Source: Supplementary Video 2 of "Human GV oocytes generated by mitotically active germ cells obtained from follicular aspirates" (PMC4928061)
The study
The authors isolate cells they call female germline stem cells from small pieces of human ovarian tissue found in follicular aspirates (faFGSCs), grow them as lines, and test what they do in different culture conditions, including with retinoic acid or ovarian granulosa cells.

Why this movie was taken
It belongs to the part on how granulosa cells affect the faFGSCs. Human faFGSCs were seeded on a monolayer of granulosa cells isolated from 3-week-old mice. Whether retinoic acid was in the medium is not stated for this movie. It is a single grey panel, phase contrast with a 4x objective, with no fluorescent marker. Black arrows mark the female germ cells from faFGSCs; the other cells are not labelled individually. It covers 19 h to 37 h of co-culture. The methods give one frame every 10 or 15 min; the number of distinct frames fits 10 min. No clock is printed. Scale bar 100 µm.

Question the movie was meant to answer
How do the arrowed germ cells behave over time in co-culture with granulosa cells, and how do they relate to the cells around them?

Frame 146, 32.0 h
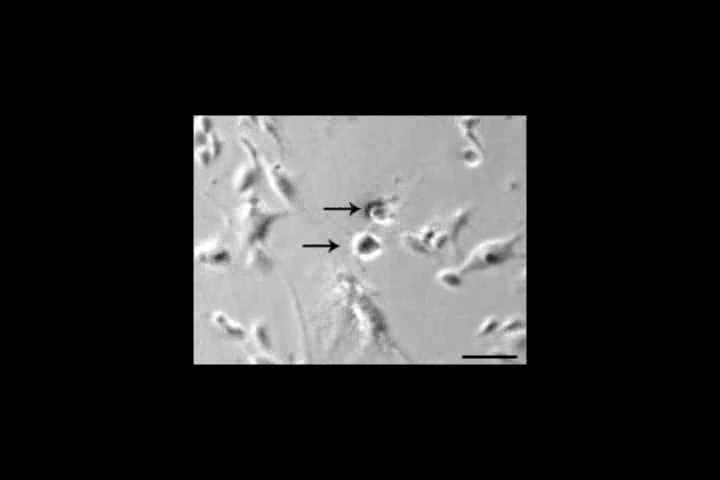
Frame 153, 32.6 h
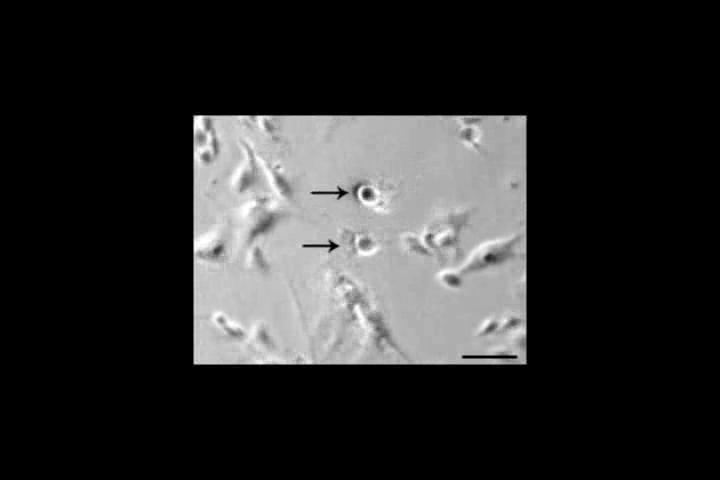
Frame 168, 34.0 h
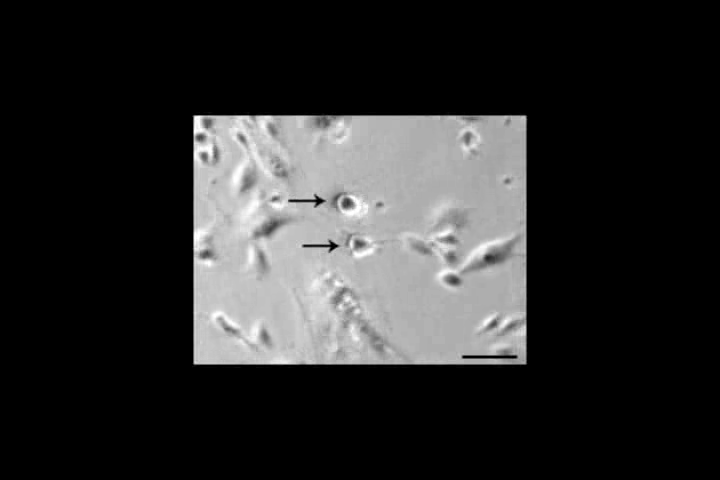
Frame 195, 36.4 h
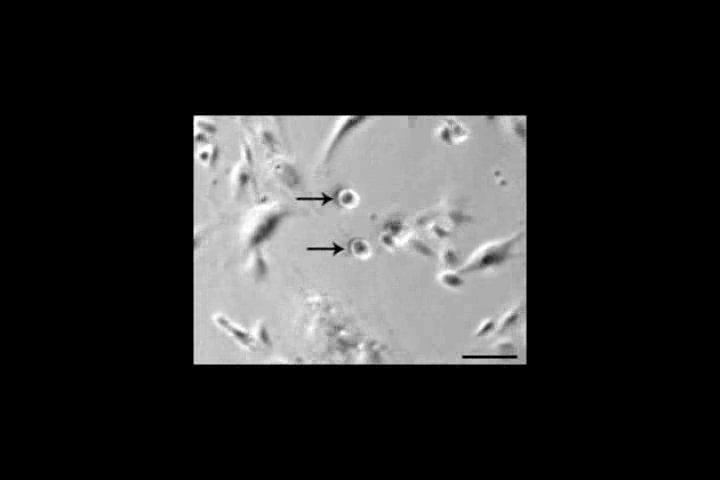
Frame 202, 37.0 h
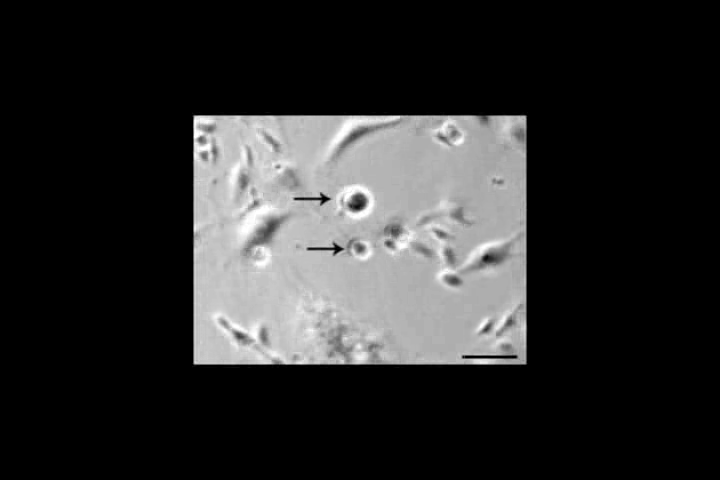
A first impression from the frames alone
The final large round 'germ cell' may be a second cell that settled on or beside the original. Seen: at 36.5 h the upper cell is a compact body about 40 µm across. By about 36.7 h a much darker round body, about 60 µm with halo, stands there. Its centre is about 12-15 µm off, and a fringe and dark nub remain on the arrow side where the old cell's crescent lay. In the same interval a second bright round body appears below the left neighbour. A small speck above the lower cell disappears and a similar one lies far to its left at 37.0 h, while the lower cell hardly changes. Inference: one disturbance or fluid flow could have set down loose cells at both sites; sudden detachment and rounding, or osmotic swelling, of the original cell remain possible. Established: growth by biosynthesis cannot double a cell's apparent volume or more within about 10 minutes. This matters because the final body could be taken for an oocyte-like product.

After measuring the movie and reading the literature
A big round cell appears in ten minutes
At the end of the movie one tracked human cell looks, within about ten minutes, like a much larger and darker round body, which is too fast for ordinary growth; the pictures cannot tell whether a second cell arrived or the same cell swelled or lifted.

The pixels cannot settle whether the large dark sphere under the upper arrow is a second cell. No membrane label, focal series or faster imaging exists, and the two proxy tests available were weak or went against a second cell.

What is seen is one event, in 1 of 2 arrowed cells, in the last 2 of 108 distinct images. The upper cell had shed fragments and shrunk from 40 to about 32-35 µm. In one 10-min step its bright ring became 47 µm, then 49 µm. None of 32 other one-step changes in the two arrowed cells, while compact and round, exceeded 5 µm. The dark core tripled in area and darkened. Field position, background and sharpness did not jump. Ordinary growth is far too slow: Video 1's single rounded cell took 6-7 h to go from about 31 to 43 µm.

Several supporting details need correction. The displacement is about 7 µm against the image just before, not 12-15 µm, and the cell was already moving and dimming then. The bright body below the left neighbour fits the resident cell rounding up, because its tail vanishes. The speck was first seen beside the upper cell's own debris and was already drifting. A shared disturbance is therefore not supported.

A second rim and nub appear on the arrow side with the jump, having been absent in the five images before. But this same cell showed a doubled rim in 12 of 23 earlier images, beside debris or a neighbour, so the sign does not prove two cells. In Video 1 one loose cell travels to the arrowed cell, yet stayed at least about 51 µm away centre to centre in the images sampled. Here the centres nearly coincide. No incoming body was seen, and none evidently vanished elsewhere.

I put a second cell at about 40%, and the same cell at about 45%, split between swelling and lifting. Swelling should pale the cell, and rounding should narrow it; neither fits well. All causes are inference.

The paper's stills from this movie stop at 36:10, before the jump. Its size data are population measurements, and EGFP-labelled human cells support its claim separately. The nearest paper opened, PMC4234975, shows oocyte-like bodies taking up fragments of neighbours, not this. What remains is a caution about two images of one cell.

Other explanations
The same cell in some form totals about 45%.
1) Same cell swelled or ballooned, e.g. late necrosis: about 25%. For: nearly concentric; change began at 198; earlier blebbing and shedding and shrinkage from 40 to 32 µm. Against: water swelling should pale a cell in phase contrast (established knowledge), but the core darkens to 0. No death marker, so untested.
2) Same cell detached, rounded and lifted, its debris giving the outer rim: about 20%. For: a neighbour rounded in the same step; a single cell with debris can show a double rim. Against: rounding normally narrows an outline, as in Video 1 (1 cell: 68 to 50 to 44 µm, frames 45-51). Focal height is untested.
3) Fusion or engulfment: about 5%; would need arrival first; untested.
4) Splice, missing time or compression: about 10%. Against: two distinct images, step difference 5.03 versus 4.59-4.96, field shift <=0.4 px. No clock is printed, so a longer gap cannot be fully excluded.
5) Ordinary biosynthetic growth: rejected on rate (established knowledge). In Video 1 one cell's ring rose from about 31 to 43 µm over some 6-7 h.

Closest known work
Nearest opened: PMC4234975 (passages): live imaging of human ovarian surface cultures, where oocyte-like structures bleb and take up pinched-off cytoplasm from neighbouring somatic cells. Same: an oocyte-like body may change by contact with another cell. Differs: small fragments within seconds; no whole cell landing and no one-step doubling.
PMC4928061 (source, opened): rounding and detachment into large cells; this event not described.
PMC4908409 (one passage): disputes identity of DDX4-sorted cells; nothing on this event.
Search listings only, not opened: PMC7052271 (no oogonial stem cells found in human cortex), PMC11809811 (identity errors in tracking motile cells), PMC5216131 (progression from apoptosis to secondary necrosis).
Left as new: only that one arrowed cell in this movie has an ambiguous identity in its last two images.

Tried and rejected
Flow setting down cells at two sites: not supported. Focus or stage jump: not seen. Double rim as proof of two cells: weakened by its own control, 12 of 23 earlier images of this cell. Docking in Video 1 as a precedent for overlap: failed, the cell stayed alongside. Automated search for sudden large round cores flagged frame 200 but also dozens of spread cells, so gave no base rate. Search for a body lost elsewhere: none evident, though off-focus or off-field sources cannot be excluded. The threshold-based halo fit broke at 198. Video 1 ring fits fluctuate, with false jumps at 100 and 115, where images are interlaced or the neighbour is close.

